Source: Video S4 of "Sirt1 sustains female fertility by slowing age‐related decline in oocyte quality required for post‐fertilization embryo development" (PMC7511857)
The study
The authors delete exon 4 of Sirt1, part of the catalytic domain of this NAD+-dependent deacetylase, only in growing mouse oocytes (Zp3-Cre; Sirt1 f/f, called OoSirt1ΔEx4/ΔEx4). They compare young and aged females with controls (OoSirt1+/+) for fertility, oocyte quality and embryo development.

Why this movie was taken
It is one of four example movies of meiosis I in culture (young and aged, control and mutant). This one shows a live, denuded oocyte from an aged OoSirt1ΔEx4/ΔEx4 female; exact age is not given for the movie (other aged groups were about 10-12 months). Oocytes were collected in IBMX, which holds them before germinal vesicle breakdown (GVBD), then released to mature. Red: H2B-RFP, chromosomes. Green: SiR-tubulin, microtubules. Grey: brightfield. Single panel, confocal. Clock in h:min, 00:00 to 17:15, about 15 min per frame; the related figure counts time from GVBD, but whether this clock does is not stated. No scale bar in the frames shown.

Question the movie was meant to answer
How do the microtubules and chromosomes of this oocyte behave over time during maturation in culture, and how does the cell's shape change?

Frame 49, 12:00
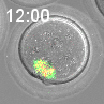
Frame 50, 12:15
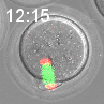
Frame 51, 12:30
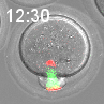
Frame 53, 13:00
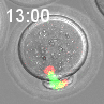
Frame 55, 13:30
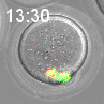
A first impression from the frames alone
Spindle parallel to the cortex turns into a protrusion within one interval at anaphase onset, as the adjacent cortex indents. Seen: two SiR-tubulin caps lie roughly along the nearest cortex from about 10:45 to 11:45. At 12:00 the chromatin stretches along that axis, while the nearby cortex moves in with a notch and a thin lip. At 12:15 the spindle is nearly perpendicular and one chromosome set lies in a small protrusion. Known: in other mouse oocytes, oblique or parallel anaphase spindles risk near-equal division, and formin-made anaphase actin can rescue asymmetry (PMC6168559). In meiosis II, furrow ingression plus chromosome-cortex attraction rotates the spindle (PMC8448345). Inference: a similar one-sided furrow may help turn this meiosis I spindle. One view cannot give the true 3D tilt, and no single cell links this to SIRT1 or age.

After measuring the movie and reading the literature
Egg's division spindle pivots as nearby surface dents
In one mouse egg cell the chromosome-separating spindle lay flat under the surface as separation began, the surface facing its middle dented slightly inward, and 15 minutes later the spindle stood nearly upright with one chromosome set in a small bulge, much as already described in normal eggs.

Three things cannot be tested here: the spindle's true 3D tilt, the order of events within a 15 min interval, and cause. A test for rolling of the whole oocyte was uninformative in the decisive interval.

A mouse oocyte normally sends one end of its first meiotic spindle out into a tiny polar body. A spindle lying flat beneath the surface is risky, because a furrow at its middle could cut the cell more evenly.

The observation holds. From 10:45 to 11:45 the spindle lay 4-9 degrees from the local surface. At 12:00 the chromatin had stretched along the spindle, marking anaphase, with the angle still 9 degrees. At 12:15 it was 68 degrees, with one chromosome set in a bulge. These angles do not depend on threshold. At 12:00 the surface facing the spindle's middle lay about 2-3 px inside the fitted outline; in 11 of 11 earlier frames it was flat or slightly convex. A thin lip had formed beside it. Roughly half the apparent inward movement was the oocyte shifting inside a still zona.

The turn occurs in 2 of 4 cells: this one and the young mutant (S2), which goes from 13 to 63 to 88 degrees. The dent facing the spindle's middle before the turn is seen in 1 of 4. S2 counts against generalising it: by the time its surface flattens the spindle has already turned, and the flattening lies to one side. The young control was already oblique before anaphase, and the aged control divides largely out of plane. Both measured turns are in mutants, but four cells cannot support a genotype link, and a published control cell looks similar by eye.

The source paper pictures this oocyte before and after the turn in Fig. 5d, without comment on orientation in the passages read. The same laboratory had described the essentials in untreated oocytes: non-perpendicular anaphase I spindles provoke a furrow at the nearby surface, and division stays asymmetric if one pole anchors and pushes out a protrusion. In meiosis II, one-sided furrowing together with protrusion or chromosome attraction rotates the spindle.

The best reading is one more example of a known rescue route. What is left as possibly new is the order: a dent before the turn, where the meiosis I account says furrowing is delayed. That rests on one frame of one cell. Whether the dent helps to turn the spindle is untested, and protrusion alone could do it. Faster 3D imaging with actin and myosin reporters and timed furrow inhibition would decide.

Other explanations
1. Protrusion with one-pole anchoring and actin-driven migration does the turning, and the dent is a by-product. For: mechanism in PMC6168559; a lip is already present at 12:00; S2 turns without a visible midzone-facing dent. Against: nothing in the movie separates the two. About 0.5, compatible with the route above.
2. Projection or rolling: the spindle was already steep out of plane, or the oocyte rolled. For: projected metaphase length 22-23 px against 29-31 px in S2 suggests tilt out of plane; the rolling test fails to exceed its null at 49-50. Against: both chromosome sets extend in the image plane at 12:00, and the dent faces the projected spindle middle. About 0.15 as the main cause.
3. Whole-oocyte displacement mimics the dent. It explains about half the inward movement, but 2-3 px remains after refitting. About 0.05.
4. Sirt1 loss or age. The turn was measured only in mutant cells (2 of 2 mutants, 0 of 2 controls, one control uninterpretable), too few to judge. Against: a +/+ panel in Fig. 2c looks similar by eye, and the route is reported in untreated oocytes. About 0.05.

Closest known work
PMC6168559 (opened), nearest. Same: mouse meiosis I, denuded oocytes, cortical non-perpendicular anaphase spindle, one-sided furrow nearby, one-pole anchoring and protrusion giving asymmetry (13 oocytes, Fig. 8f). Differs: there furrowing is delayed when a pole anchors; here, in one frame of one cell, a shallow dent and lip appear before the turn. That order is all that is left as possibly new. Its introduction also cites an earlier report (reference 16, Elbaz 2010; not opened, one search did not return it) for a parallel MI spindle rotating 90 deg after anaphase.
PMC3179692 (opened): unilateral midzone furrow plus cap protrusion rotates the spindle; meiosis II.
PMC8448345 (opened): furrow ingression plus chromosome attraction rotates the spindle; meiosis II.
PMC7341875 (opened): post-anaphase migration; only spindles that kept a horizontal orientation were analysed.
PMC3690527 (opened): Cdc42 cap and protrusion; no MI rotation in the passages read.
PMC3256179 (opened): MI asymmetry; no MI rotation in the passage read.

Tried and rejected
Rolling by granule correlation: the earlier unmasked version could include spindle residue, and its 25 deg control used the same image, so it is replaced by a spindle-masked version with a distant-frame null. The key interval 49-50 scored 0.236, inside the null (0.20-0.38): uninformative. S2 53-54 gave +36 unmasked and +39 masked (0.315, null 0.30-0.50), close to the spindle's 38 deg move round the cell, so S2 may have rolled but this is not significant.
Dent in fixed coordinates (about 5 px) overstated it; refitting gives 2-3 px.
Two-Gaussian chromatin separation splits even compact plates by about 6 px, so it was not used.
Automatic cortex profiles in S1, in late S2 and after frame 50 jump between edges and were not used.
Zona drift and duplicate frames: excluded.
Genotype or age link: cannot be tested with one cell per group.

